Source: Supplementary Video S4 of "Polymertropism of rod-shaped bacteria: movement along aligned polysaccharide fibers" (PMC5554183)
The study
The authors spot drops of the rod-shaped, surface-motile bacterium Myxococcus xanthus on agar gels and ask how the physical state of the gel affects cell movement and colony spreading. A gel is compressed by wedging a piece of plastic tubing between the dish wall and the agar; water squeezed onto the surface is left to evaporate before cells are spotted.

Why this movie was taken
It is one of four time lapses of flares, the groups of cells that advance from a colony's edge, on uncompressed or compressed agar. Here the agar is compressed, with the compression axis running top to bottom of the image, and the field is at the top edge of the colony. Single panel, transmitted light on an inverted microscope, no fluorescent marker. The strain (presumably wild type) and tubing diameter are not stated for this movie. It covers the first 12 h of growth, with one image per minute according to the methods; the file has about 341 distinct frames, so the interval per distinct frame is unsure. No clock or scale bar is printed; the field is 3.7 mm wide.

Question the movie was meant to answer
How do flares at this edge of the colony emerge and move over time when the agar is compressed?

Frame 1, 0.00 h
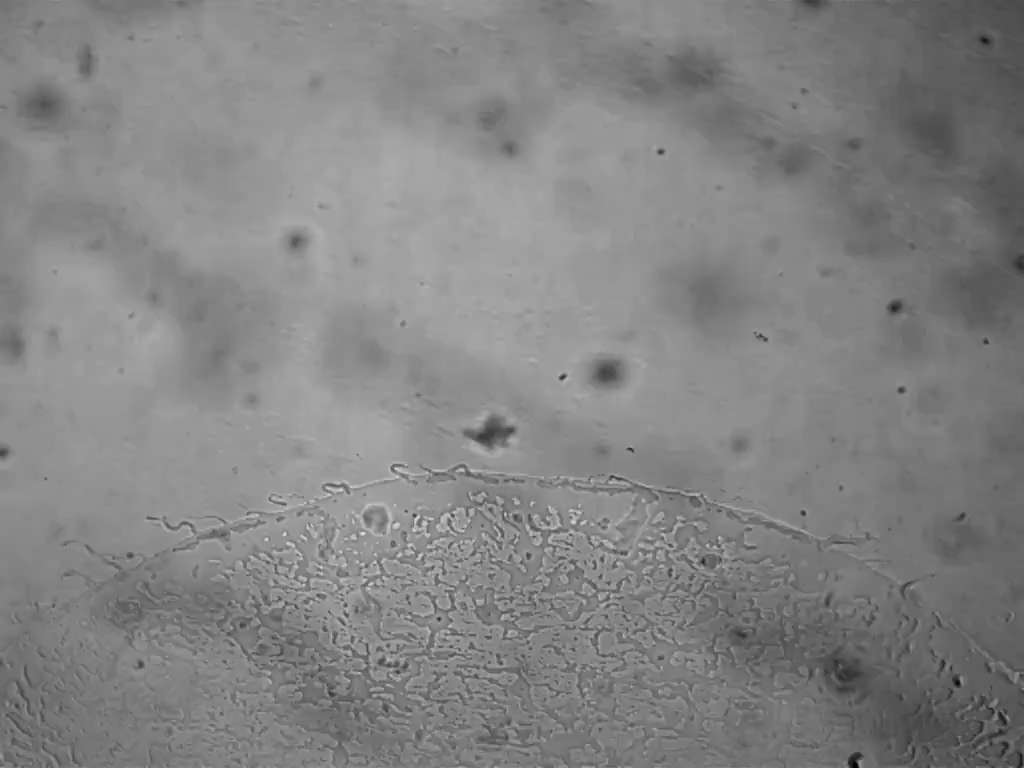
Myxococcus xanthus is a rod a few micrometres long that glides without flagella. From other work, its A-motility uses Agl–Glt adhesion complexes, mostly driving individual cells, while S-motility uses retracting type IV pili and pulls grouped cells along. The rods lay down slime that others follow, align by contact, and reverse every several minutes, so a colony spreads as cohesive groups, or flares. Colonies on stressed agar are known to spread preferentially perpendicular to compression (elasticotaxis), a response that depends on A-motility (PMC4183962), possibly because the gel's polymers align that way. Here that favoured direction runs side to side, tangent to this edge of the colony, so the experiment pits outward spreading against the gel's orientation.

The colony is at an early stage: cells have gathered into a broken network of clusters inside the spot, many of them drawn out sideways, and into a thin band along its margin, probably where the drying drop deposited them. Hooked or wavy ribbons of cells, many rods wide at this scale, lie on and just outside the margin, and on the flanks some point sideways off the colony. They could be the first flares, turned along the edge, or cells left behind as the drop shrank; one frame cannot show direction of travel. The agar beyond carries no cells that can be made out.

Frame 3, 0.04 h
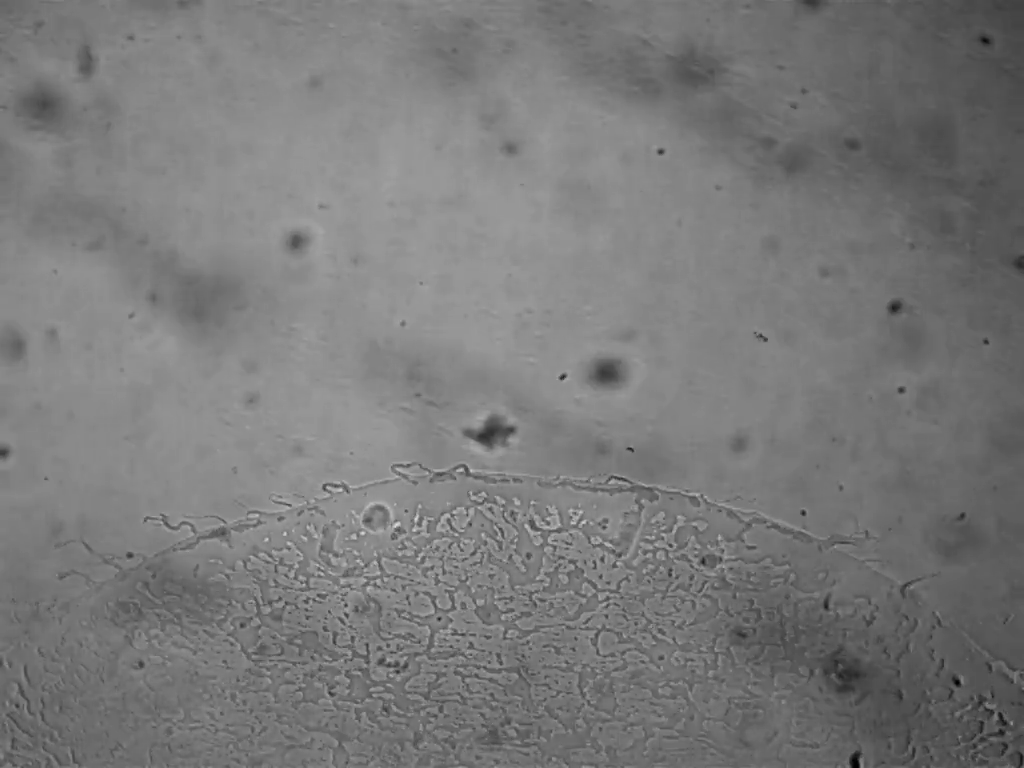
The colony has barely changed, as expected for cells that usually glide only a few micrometres per minute: over about two minutes a group should move roughly 10 µm at most, near the limit of what can be followed in a 3.7 mm field. The margin band, the clustered network inside the spot and the sideways-pointing ribbons on both flanks keep essentially the same arrangement, and nothing advances farther onto the open agar.

The hooked ribbon just left of the colony's top now looks like an elongated loop lying along the edge. The apparent extension of almost 100 µm is too large for gliding in this time, so part of the loop was probably already there and poorly resolved in the first image. Whether cells follow the gel's favoured direction therefore rests so far on the shape of these ribbons, not on measured movement.

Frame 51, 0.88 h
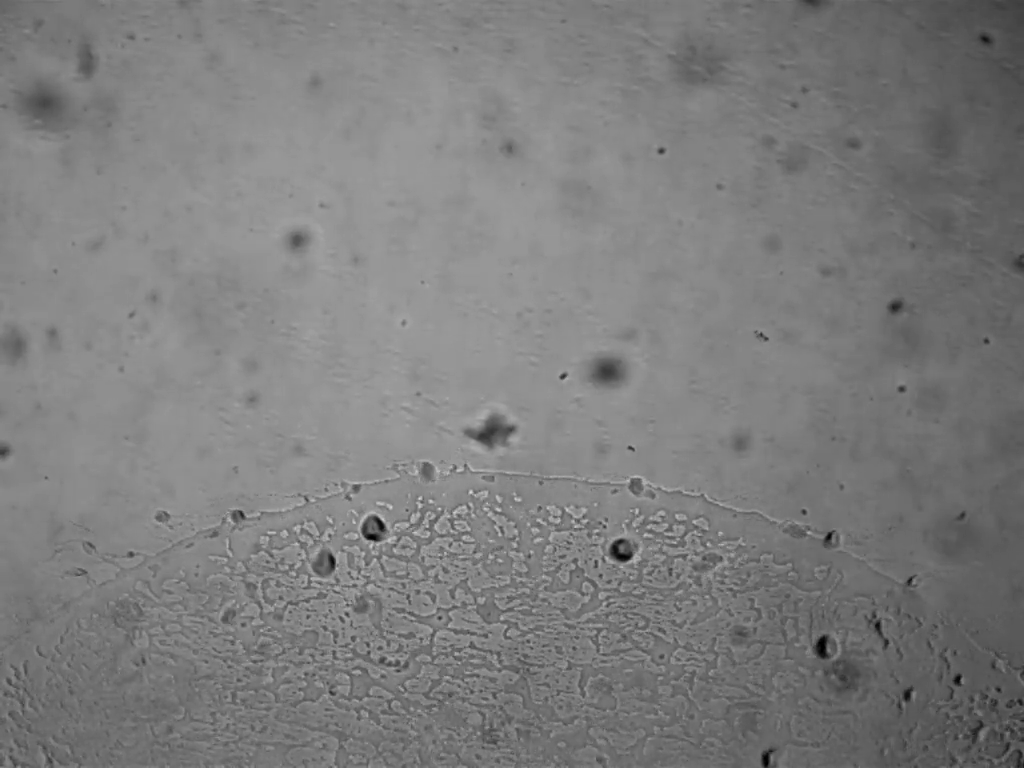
The cells are consolidating before they spread: the hooked and looped ribbons around the margin draw in over roughly half an hour, leaving compact knots about 40-60 µm across along or just outside the edge. Because the ribbons shorten instead of advancing, they are probably cells left by the drying drop or stalled early groups, and their shape is weak evidence for sideways guidance.

Just inside the edge, patches of cells likewise round up into bodies nearly 100 µm wide, which then darken, probably as cells pile into thicker mounds. Pulling in over 100 µm in this time needs only a few micrometres per minute, compatible with motility; pilus retraction and cell-cell adhesion could do it, though capillary forces in a drying film could contribute. Starvation-induced fruiting seems unlikely this early.

On the left flank a cluster outside the edge stays tied to the margin by thin sideways threads, the remains of a ribbon. Fainter streaks on the open agar keep a fixed pattern and are probably gel texture, so no flare has advanced.

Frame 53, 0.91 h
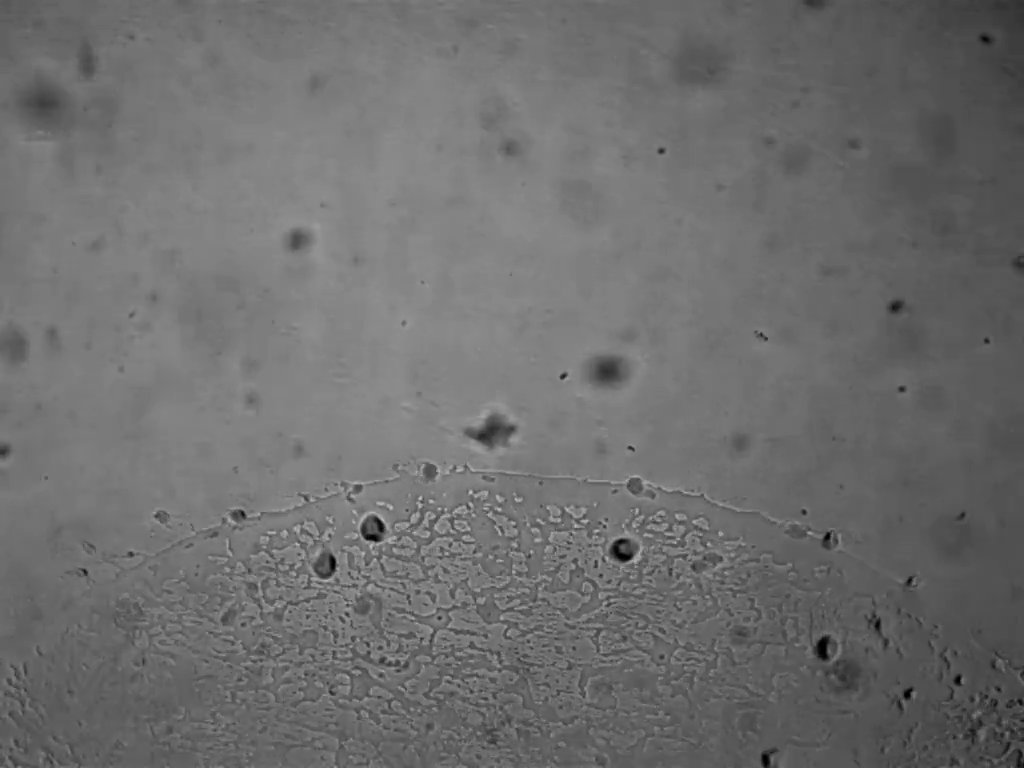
The colony holds its arrangement over these roughly two minutes, as expected if cells glide only a few micrometres per minute. The margin band, the knots along it and the sideways-drawn network inside the spot all stay in place, and no flare reaches the open agar. The compact bodies just inside the edge also persist without spreading back out. That fits cells held together by adhesion and pili, though a passive clump left by drying would look the same over so short a time.

The threads joining the left-flank cluster to the margin persist, so they are real trails of cells or slime. The fine sideways streaks on the agar fade everywhere at once, even far from the colony, as the image becomes dimmer and smoother, so they should not count as evidence of guided movement. Whether flares will turn sideways remains open.

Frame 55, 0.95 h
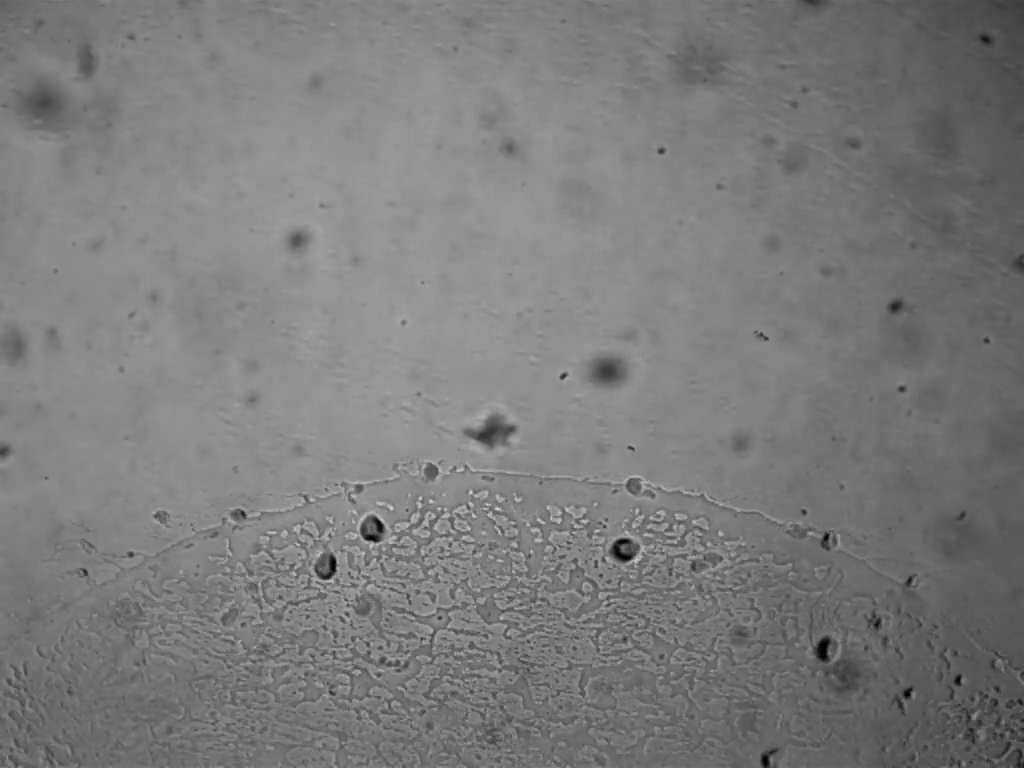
The colony is still holding its ground rather than spreading: over these two minutes or so the margin band, the knots along it and the sideways-drawn network inside the spot keep their positions, and no flare pushes onto the open agar. That fits cells still bound in groups, presumably by pili and adhesive matrix, with any gliding too slow or too often reversed to shift a whole group measurably. One dark clump inside the right flank looks more lobed and less drawn out, perhaps as cells rearrange within it, but the sharper image could account for this.

The fine streaks have returned together across the agar, even about a millimetre or more beyond the edge, so their earlier fading was an imaging effect. They probably mark texture in the gel surface or its liquid film, not cells. Many run sideways, though those at the far upper right slant, so they do not by themselves show polymer alignment or elasticotaxis.

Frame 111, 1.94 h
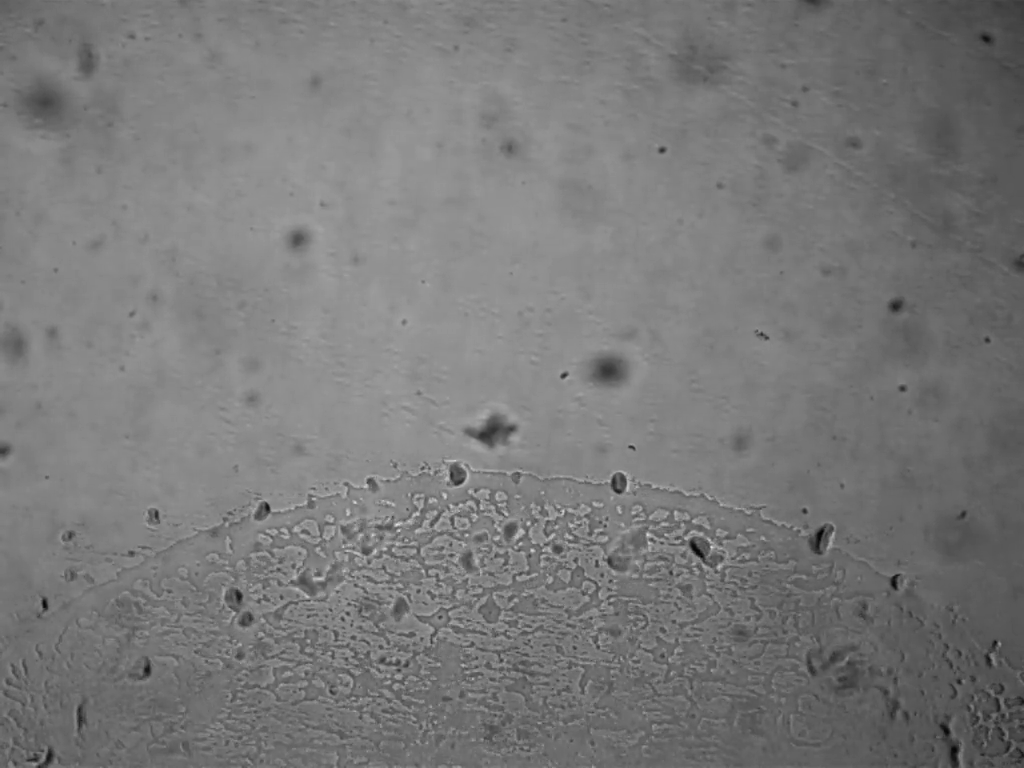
The cells' early mounds prove temporary. The three large ones just inside the edge stay compact for about half an hour, then slump over roughly 20-30 minutes into thin, ragged patches, while smaller bodies gather elsewhere inside the spot. Early starvation aggregates can also disperse (PMC10654071), so the turnover alone does not exclude fruiting, but the timing still makes it unlikely. Cells probably cluster by pili and adhesion, then crawl apart, although spreading liquid could help flatten a mound.

The knots along the margin now move as units, and from both shoulders they slide toward the colony's top. The knot near the top and one on the left shoulder shift rightward by roughly 100 µm; one right of the top and two on the right shoulder shift leftward by about 50-70 µm. These speeds of about 1-2 µm per minute, while debris on the agar stays put, fit collective gliding along the edge, though a shrinking liquid film could also draw them. On the left flank, a detached cluster moves about 40 µm sideways off the colony and then partly returns, as if the group had reversed.

The margin has become finely toothed, perhaps the first small groups pushing out, but no sizeable flare has advanced yet.

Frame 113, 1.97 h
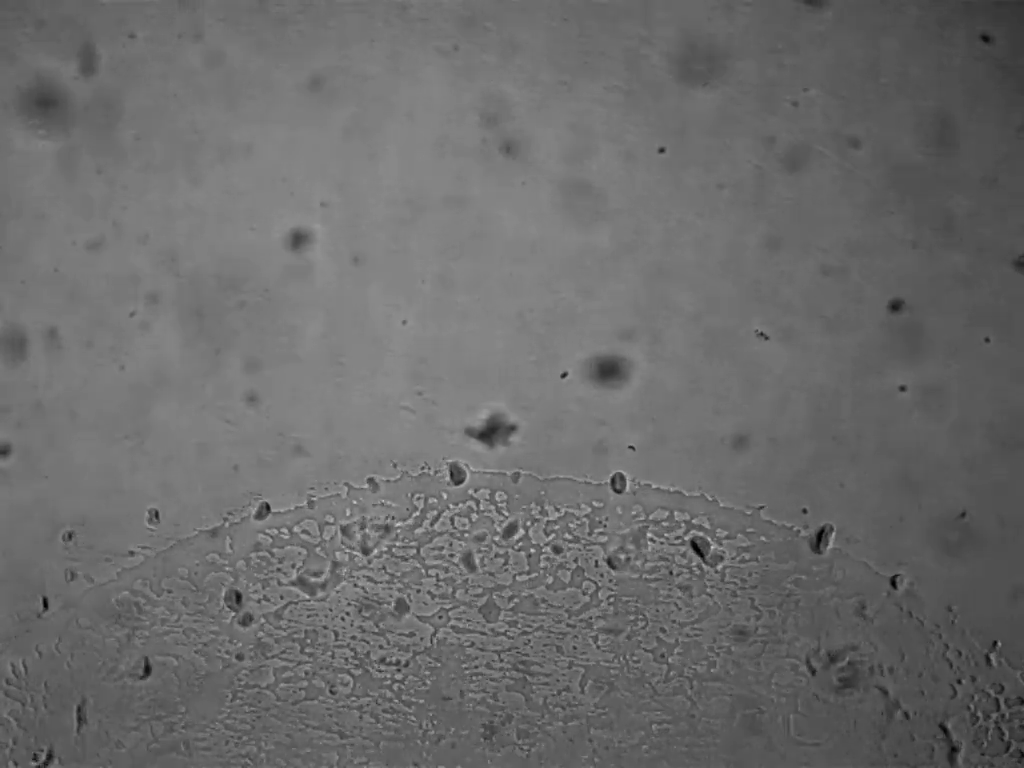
The colony holds its arrangement over these two minutes or so, as expected at the 1-2 µm per minute at which its knots were sliding. At that rate a knot should move only 2-4 µm, about the finest shift this field can show, so their staying in place along the margin does not mean that gliding has stopped.

The fine teeth along the top and right shoulder reappear at the same places, including one drawn out along the edge beside the right-hand knot. They are therefore real irregularities of the margin, possibly small groups of cells starting outward, but none has lengthened measurably.

The slumped mounds remain ragged patches and do not re-gather. The fainter network inside the right flank fades together with the gel texture as the image dims, so it is not evidence that cells dispersed. No sizeable flare has advanced, and sideways guidance remains untested.

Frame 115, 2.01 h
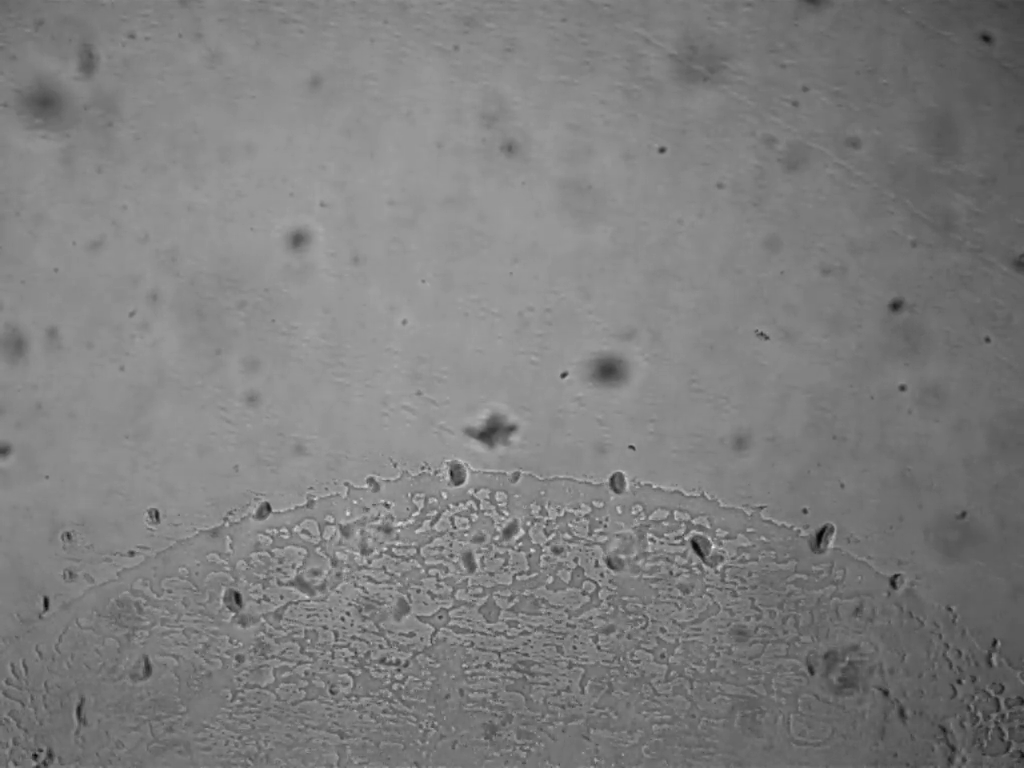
The colony again holds its arrangement, as it should over two minutes of gliding at 1-2 µm per minute. The knots along the margin stay within about one resolvable step of where they were. The teeth on the top and right shoulder also persist, including the one drawn out along the edge, without lengthening, so cells there have not yet organised into an advancing flare.

The sideways-drawn network inside the right flank is distinct again along with the gel texture, confirming that its earlier fading was optical and that those cells never dispersed. Inside the left half of the spot, the slumped mounds look fainter and less sharply outlined, and a small body beside a compact clump has blurred. Cells may still be crawling out of these piles, but the change in image quality could explain much of this. Neither outward spreading nor sideways guidance can be judged from this interval.

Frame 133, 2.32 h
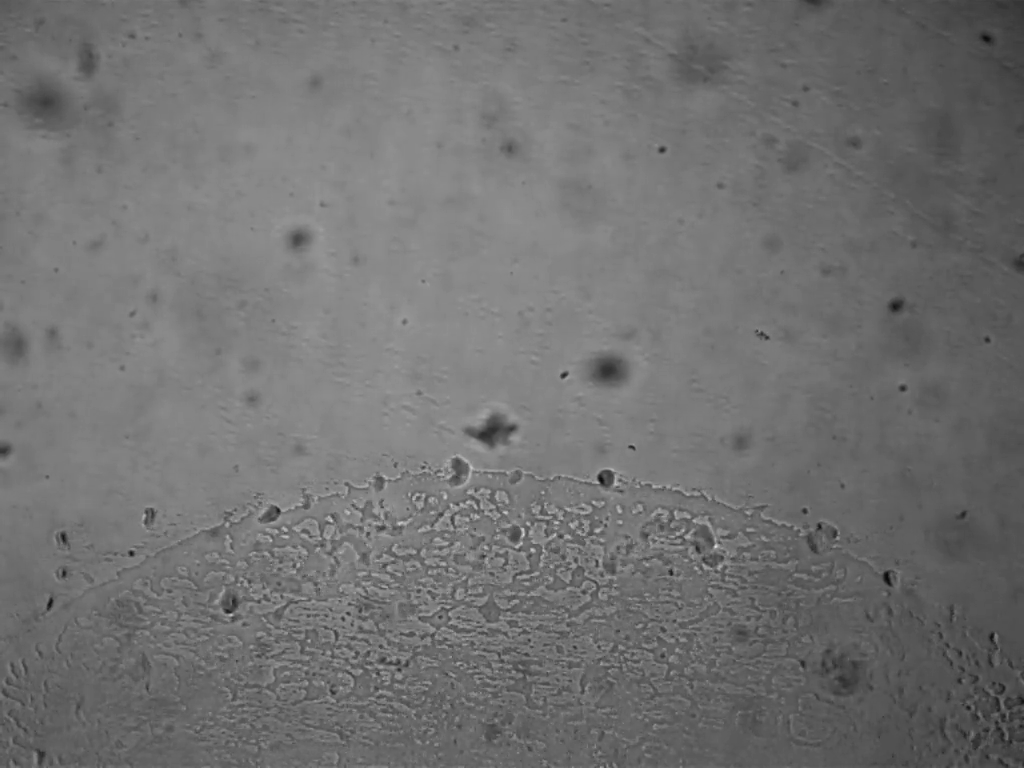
The cells' piles are still breaking down while other groups glide sideways as units. The right-shoulder knot and the large clump inside the right flank keep their positions but progressively lose their dark, raised look and turn pale and lobed over about 10-15 minutes. The knot at the colony's top flattens too, and several small bodies inside the spot fade away. Overall dimming cannot explain this, because neighbouring knots stay dark; cells are probably crawling out of the piles, perhaps helped by liquid.

The knot right of the top slides about 40 µm leftward and the left-shoulder knot about 25 µm rightward, continuing their earlier courses at 1-2 µm per minute. More telling, three small clusters on open agar left of the colony shift 15-30 µm sideways, away from it. The margin is not touching them, so it is less likely to be steering them; gel guidance fits, though older slime trails or a liquid film could also do so. No large flare has advanced.

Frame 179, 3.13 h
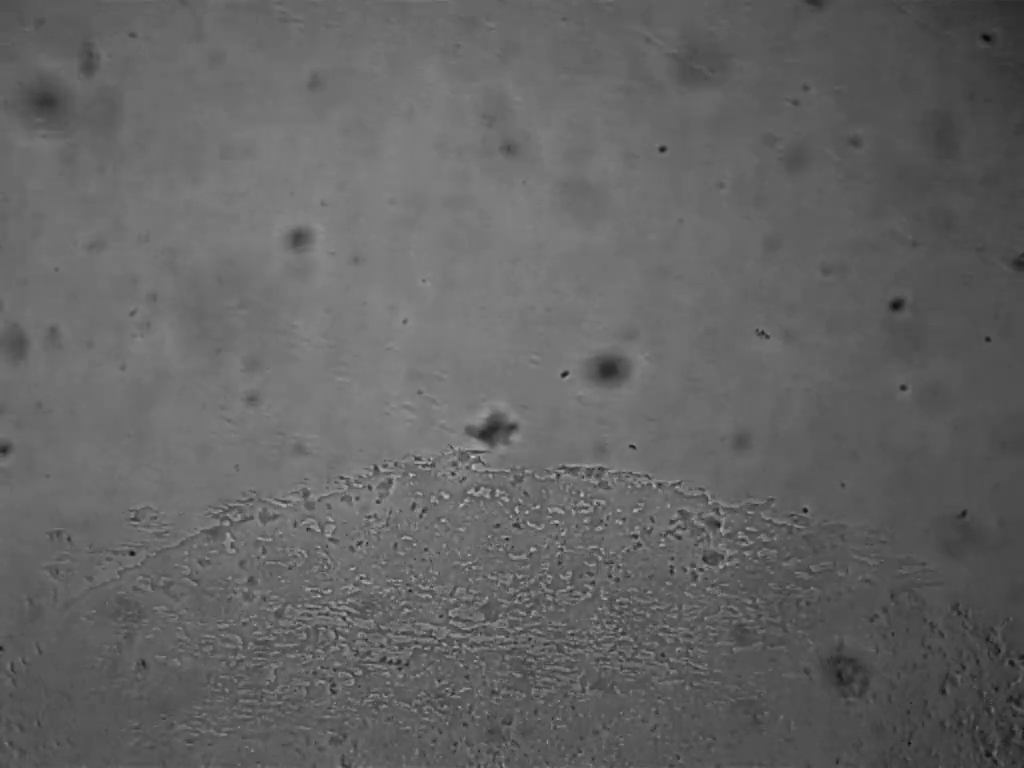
The colony now begins to spread, and it spreads sideways. On the right shoulder, the two margin knots come apart one after the other, the upper by about 2.6 h and the lower soon after. Narrow parallel streams of cells then extend from both places, reaching roughly 130-170 µm past the old edge, or about 3 µm per minute, a plausible gliding speed. The margin at the colony's top advances only a few tens of micrometres.

The streams run nearly straight along the gel's favoured direction and leave the sloping edge behind, so the edge is unlikely to be steering them. This is the strongest sign of elasticotaxis so far; a liquid film alone should not favour one axis, although gel grooves could. Left of the colony, clusters on open agar also loosen into sideways streaks, and the knot right of the top flattens into a sliver along the edge.

Nearer the edge, larger patches break into small pieces, so the mounds probably acted as reservoirs whose cells are now dispersing. Deeper cells line up as well: their strands are now the most sideways yet, with an orientation index of about 0.27 against 0.14 at the start (1 would be perfect alignment), so cells appear to respond to the gel's axis inside the spot too.

